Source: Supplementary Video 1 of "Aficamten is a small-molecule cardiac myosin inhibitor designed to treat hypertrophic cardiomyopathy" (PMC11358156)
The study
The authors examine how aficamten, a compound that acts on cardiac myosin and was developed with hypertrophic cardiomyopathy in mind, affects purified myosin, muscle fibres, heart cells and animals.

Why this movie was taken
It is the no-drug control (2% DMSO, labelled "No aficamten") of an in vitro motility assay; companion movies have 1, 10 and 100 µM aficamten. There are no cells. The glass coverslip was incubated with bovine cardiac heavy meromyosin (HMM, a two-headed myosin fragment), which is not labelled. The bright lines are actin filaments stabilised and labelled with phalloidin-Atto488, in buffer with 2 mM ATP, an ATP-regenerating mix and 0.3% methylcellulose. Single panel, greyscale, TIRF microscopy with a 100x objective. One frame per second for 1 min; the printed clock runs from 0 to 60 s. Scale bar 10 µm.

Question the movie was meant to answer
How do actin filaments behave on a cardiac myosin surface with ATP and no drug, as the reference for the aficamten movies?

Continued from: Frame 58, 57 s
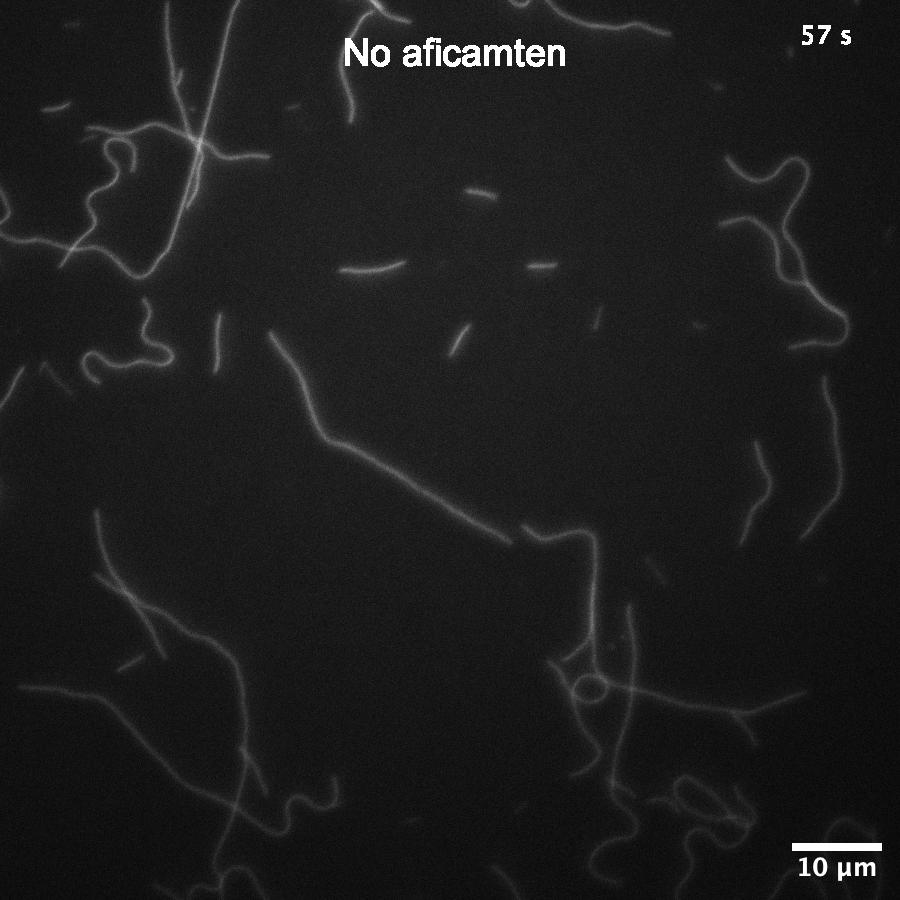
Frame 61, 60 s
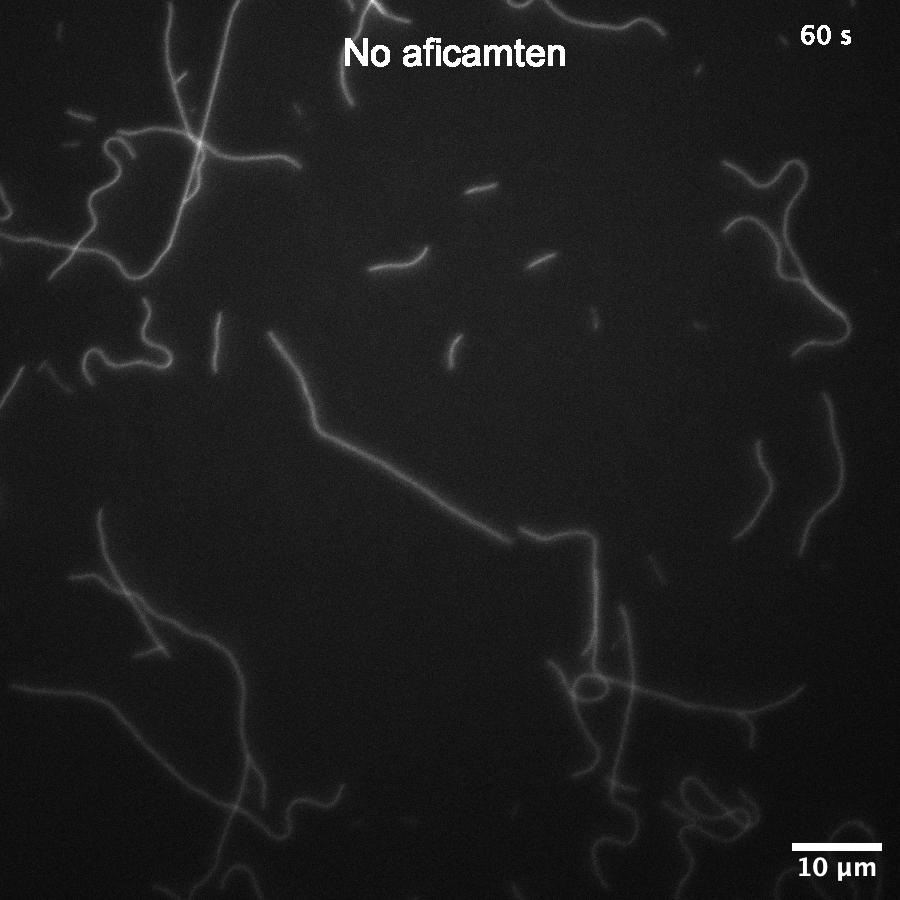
The cardiac HMM heads finish the minute still driving full-speed sliding, so neither fuel nor motor activity has visibly run down. In 3 s, the filament crossing the held bundle moves tip and tail about 3.5 µm, and the 7 µm filament moves both ends about 3 µm, or 1.0–1.2 µm/s. A longer filament across the field moves at only about 0.6 µm/s.

The formerly arched filament pushes its front another 2 µm past the old obstacle while its hooked rear is drawn in about 1.5 µm, confirming that the stall has lifted. The free 3 µm fragment glides about 2–3 µm and meets a held filament's end.

Two short filaments swing about 25° around nearly fixed ends, probably each held by one or a few heads. The thick filament's ends remain held and its outline moves less than about 0.5 µm, a flexing that heat or weakly loading motors could equally cause.

The drug-free baseline is thus sustained sliding, near 1 µm/s for free filaments, alongside slow filaments and a sizeable held population; aficamten effects should be judged against all of these.

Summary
Cardiac HMM on the glass spends ATP to slide actin along its own axis. Known myosin biology supplies the mechanism: heads bind, swing and release out of step, and each filament's polarity sets its direction. Only actin is visible, so its movement reports the unlabelled motors. By 7 s, filaments advanced at roughly 0.8–0.9 µm/s with bodies following their tips through tight turns. By 35 s, near-parallel neighbours had slid in opposite directions, arguing against flow. Free filaments still moved at about 1 µm/s at 60 s, so neither fuel nor motor activity visibly failed.

Strong attachments opposed this work. The thick filament and the right-angled one stayed anchored throughout; the right-angled one's corner sharpened and softened, probably under changing motor load, while the thick one barely flexed. Two fronts stalled while the actin behind them buckled. The arched filament's front stopped from about 10 s until about 55 s; the deeply folded filament's stopped from about 33 to 42 s and then ran on at about 1.4 µm/s.

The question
With ATP and no drug, actin slides continuously over cardiac HMM for the full minute, mostly at 0.7–1.2 µm/s when unobstructed. Brief values near 1.3–1.4 µm/s occurred, one possibly aided by recoil. Direction varies between filaments. Others are slow, pivot or remain held: one long filament crept about 17 µm in the minute, near 0.3 µm/s at both ends. Roughly half of the visible actin length kept to the same tracks for most of the minute, an upper limit on the held share because filaments sliding along their own track count too.

The movie answers clearly that the surface is active: matched tip and tail movement at 7, 28, 42, 57 and 60 s shows translation, and 35 s shows opposite directions. It answers partly how fast, because selected filaments were followed by eye. As a reference it needs full tracking, with speed and mobile fraction reported separately. It cannot itself show what aficamten does.

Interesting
First, blocked filaments buckle, then escape (about 10–55 s and 33–43 s). Motor push against a local attachment is the likely cause, with fair confidence; the attachment's nature is unknown, and the arched filament stopped before the held filament touched its front. Fitting the bending shapes could estimate force, and varying HMM density should change buckle size and escape time.

Second, one filament about 3 µm long pivots around the same end from 0 to 60 s. Normal cardiac heads should release within a fraction of a second at 2 mM ATP, so one inactive head or a nonspecific contact probably holds it; surface defects and inactive motors are known pinning points in such assays (PMC12056559). I am confident of the pivoting, less of the cause. Removing ATP-insensitive heads by spinning HMM with actin and ATP, which raised the moving fraction in other HMM preparations (PMC6494787), or changing the surface blocking, would separate these.

Third, another short filament slows from about 0.7 µm/s near 13 s to a net 0.35–0.4 µm/s between 13 and 49 s while turning. Too few heads, or local drag, could explain it; this is one filament, so confidence is low. Speed measured against length at several HMM densities would test it.

